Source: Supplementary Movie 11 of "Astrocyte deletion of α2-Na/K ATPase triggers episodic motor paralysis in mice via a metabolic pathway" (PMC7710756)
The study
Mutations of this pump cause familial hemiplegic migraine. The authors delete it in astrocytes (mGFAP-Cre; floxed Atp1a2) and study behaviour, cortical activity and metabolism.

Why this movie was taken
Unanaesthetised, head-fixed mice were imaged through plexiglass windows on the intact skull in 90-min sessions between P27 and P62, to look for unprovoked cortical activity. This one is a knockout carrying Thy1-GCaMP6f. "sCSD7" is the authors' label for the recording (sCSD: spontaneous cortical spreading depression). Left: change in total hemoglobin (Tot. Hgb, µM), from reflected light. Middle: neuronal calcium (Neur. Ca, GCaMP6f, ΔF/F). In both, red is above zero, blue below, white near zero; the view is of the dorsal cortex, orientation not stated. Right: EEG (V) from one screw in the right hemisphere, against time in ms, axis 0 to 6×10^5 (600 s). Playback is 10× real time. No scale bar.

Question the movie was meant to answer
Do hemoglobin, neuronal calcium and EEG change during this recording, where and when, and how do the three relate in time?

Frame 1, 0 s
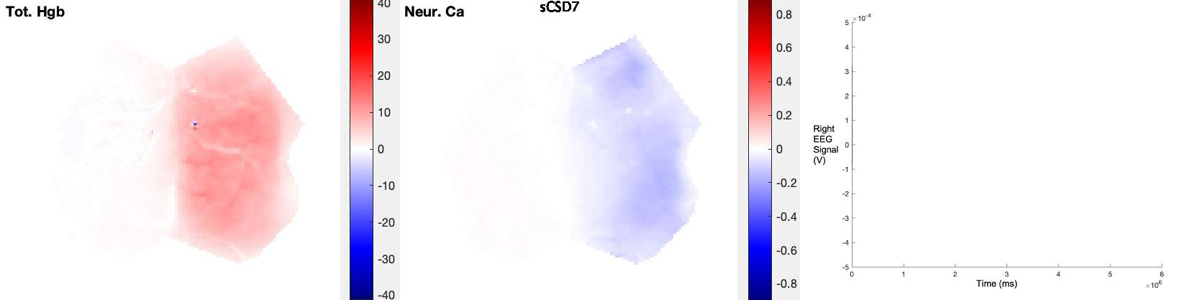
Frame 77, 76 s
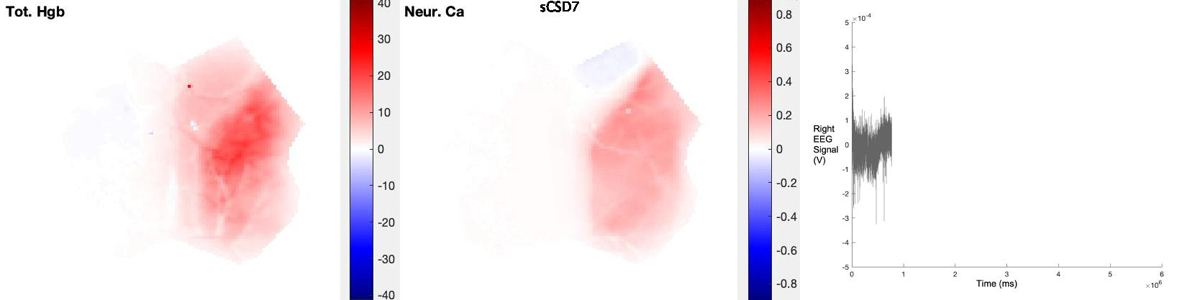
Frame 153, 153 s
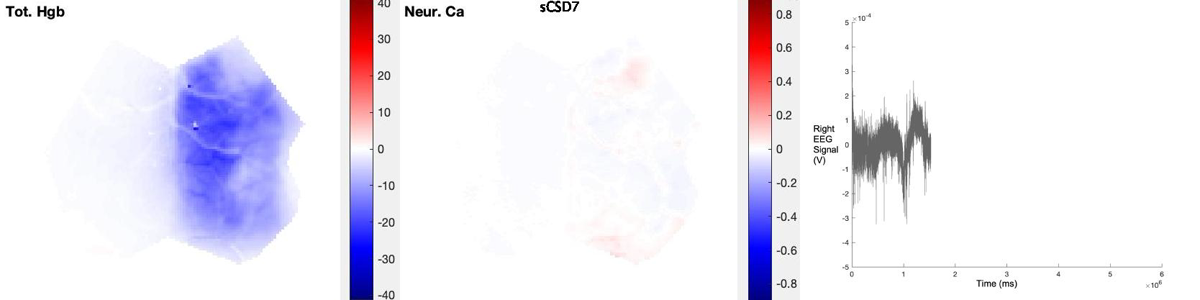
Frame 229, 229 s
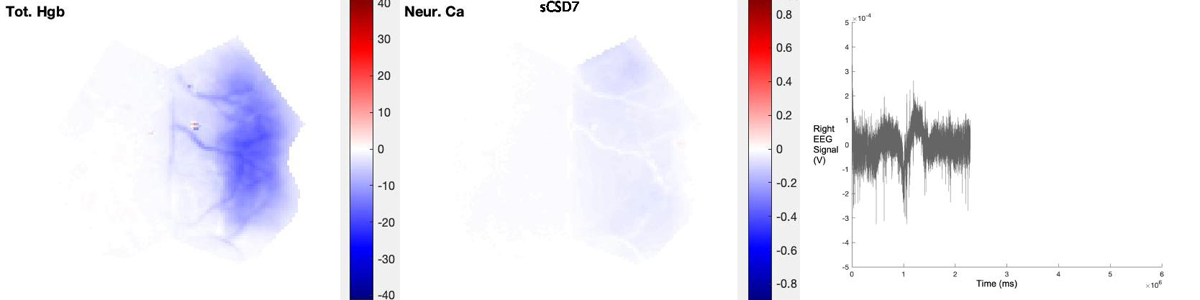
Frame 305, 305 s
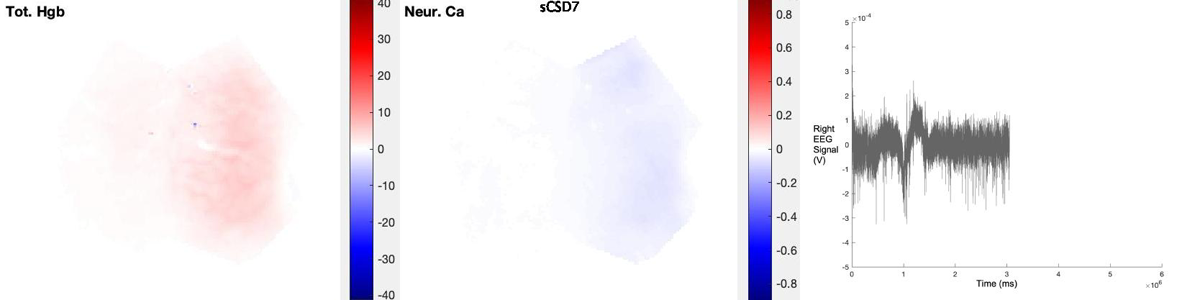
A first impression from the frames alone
The blood-volume deficit travels medial to lateral, against the lateral-origin depolarization, and is deepest early where the calcium rise was weak. Seen: calcium starts laterally and fades toward the midline, and the hyperemia is also weak medially. Yet the deficit at 119-136 s is concentrated in a medial band while the lateral rim is near or above zero. By 188-229 s the deepest loss is lateral and medial cortex has largely refilled. Delay from front to deficit is about 70 s near the origin and 40 s in late-invaded cortex (notes). Established: oligemia follows spreading depression. Inference: local depolarization size does not set the timing or early depth of the constriction. Arterial territory (medial against lateral supply), longer lateral dilation that postpones constriction, or upstream arterial tone conducted along vessels could set it instead.

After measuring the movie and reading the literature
Blood loss after brain wave recovers midline first
In six recorded waves from three mutant mice, the drop in blood volume that follows a spontaneous wave of cell depolarization bottomed out and refilled earlier near the midline than at the side of the brain, even when the wave itself had come from the side.

What is missing comes first. No movie shows a wave that starts at the midline, none shows a control mouse, and no artery or flow was imaged, so the cause is untested.

In this recording calcium reaches half-height at 34 s laterally and 72 s medially. A hyperemia follows, strong laterally and nearly absent medially, and then blood volume falls below its starting level across the hemisphere. Medial cortex plunges, bottoming at 134 s; lateral cortex slides to a similar depth at 187 s and recovers about a minute later than medial cortex. The zones meet at a fairly sharp longitudinal border.

The first reader's description needs trimming. The start of the fall is not medial-first; it follows the front-to-back axis. The rim 'near or above zero' comes from subtracting each pixel's ten-minute mean. The link to weak calcium is poor and reverses by 170 s. What stands is the order of trough and refill.

That order holds in 6 of 6 measured events from three mice: 23 of 23 bands for the trough and 20 of 20 for the refill. It is large in M3 and M1 and small, 8-23 s, in F2. Half-fall follows it in only 15 of 23 bands. In F2 the wave runs front to back; in sCSD3 medial calcium arrives 7-9 s after lateral, yet the medial trough is 8-17 s earlier. A seventh event, sCSD2, could not be measured, and its printed plot shows no clear medial lead.

I read this as a regional difference in how vessels recover, possibly reflecting arterial supply; that step is inference. The main rival is a longer lateral depolarization sustaining dilation. It is not excluded: lateral calcium lasts longer in sCSD7 and in three of four sCSD4 bands. It is weakened because calcium offset does not predict trough time (R2 0.01) and because the largest calcium lag in sCSD4 goes with its smallest trough gap. Stronger lateral hyperemia is tied to position and cannot be separated.

The source paper already plots part of this. Supp. Fig. 8h shows this event along x, with the deficit visibly tilted against the calcium stripe, but only the peak was fitted. Fig. 3d and Supp. Fig. 7 show the early medial band. The text calls the signals time-locked. The nearest other paper opened, the review PMC12395755, gives the usual oligemia with no such order, and cites older work on separate vascular conduction that I could not read. What is new is the measurement and its repeat. The authors' induced waves in controls, replotted along x, would test it.

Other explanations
1. Longer lateral depolarization postpones the trough (about 25%). FOR: in sCSD7 calcium stays above half-peak 88 s laterally vs 37 s medially, rho 0.46 with trough time; in sCSD4 lateral calcium decays later in 3 of 4 bands (57 vs 38, 81 vs 46, 68 vs 64 s), and in sCSD3 a lateral tail persists, so F2 does not exclude it as I first wrote. AGAINST: by half-decay the M3 zones differ little (sCSD7 101-112 s medial, 106-107 s lateral); calcium offset gives R2 0.01 for trough time; the front pole has short calcium (39 s) but a late trough (172 s); in sCSD4 the largest calcium lag (35 s) goes with the smallest trough gap (12 s). Calcium tails are also contaminated by hemoglobin: a medial second rise coincides with the deficit.
2. Stronger lateral hyperemia delays the trough (cannot be separated from position): rho 0.67 with trough, 0.72 with refill.
3. Constriction conducted along arteries medial to lateral (about 10%). FOR: smooth sweep in M1. AGAINST: start of loss is not medial-first; border-like in M3.
4. Late venous drainage laterally (about 10%; may add to others): dark trunks persist across refilled medial cortex.
5. Returning depolarization (<3%): no second lateral calcium wave.
6. Artefact (about 5% for the order): per-pixel offset cannot move a trough. Stated global regression seems not applied to the displayed M3 maps (mean swings -6.6 to +5.0 uM); F2 maps have large contralateral swings, so F2 is weaker.

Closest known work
- PMC7710756 (source, opened): nearest. Same data; Supp. Fig. 8h plots the tilt, Fig. 3d shows the early half. Left as new: the measured order, its repeat in 6 of 6 events, and its independence from calcium arrival.
- PMC12395755 (opened at keyword passages), nearest other paper: review of awake-rodent spreading depolarization. Same: hypoperfusion, hyperemia, lasting oligemia; the wave ignores arterial territories. Cites Brennan 2007 'Distinct vascular conduction with cortical spreading depression' and Ayata 2004 (mouse hypoperfusion), neither read; the first title suggests vessel responses separable from the tissue wave. Differs: no medial/lateral order in the passages read.
- PMC7393358 (opened at keyword passages): CSD propagation paths in mice; about the wave, not the later deficit.
- PMC7262908, PMC4967947, PMC3121757 (not opened, listed): Atp1a2 models and CSD.

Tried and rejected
- Pre-wave re-baselining: removes 'lateral rim above zero', keeps the trough order.
- Calcium onset, offset, peak: weaker predictors than position; hyperemia not separable from position.
- Global, beta and contralateral subtraction plus raw, four bands: order kept 16 of 16, smallest gap 20 s.
- Six columns x 3-4 bands in all six events: trough and refill order held; half-fall order did not (15 of 23).
- Went against my first version: F2 calcium is not near-identical in the two zones; x-axis plots do exist (Supp. Fig. 8); sCSD2 shows no clear order.
- Lateral cortex in sCSD1 contains bubble-like marks and a patch that barely loses blood (trough -2.2 to -3.5 uM in its two posterior bands), so its largest gaps (135 s) are less reliable.
- sCSD1, 4 and 6 start mid-event, so onset times there are incomplete; sCSD1 has no calcium.
- Duplicate frames: none.
- Calcium of other movies was decoded on the hemoglobin scale; only timing is used.
- Nine searches, no direct match.

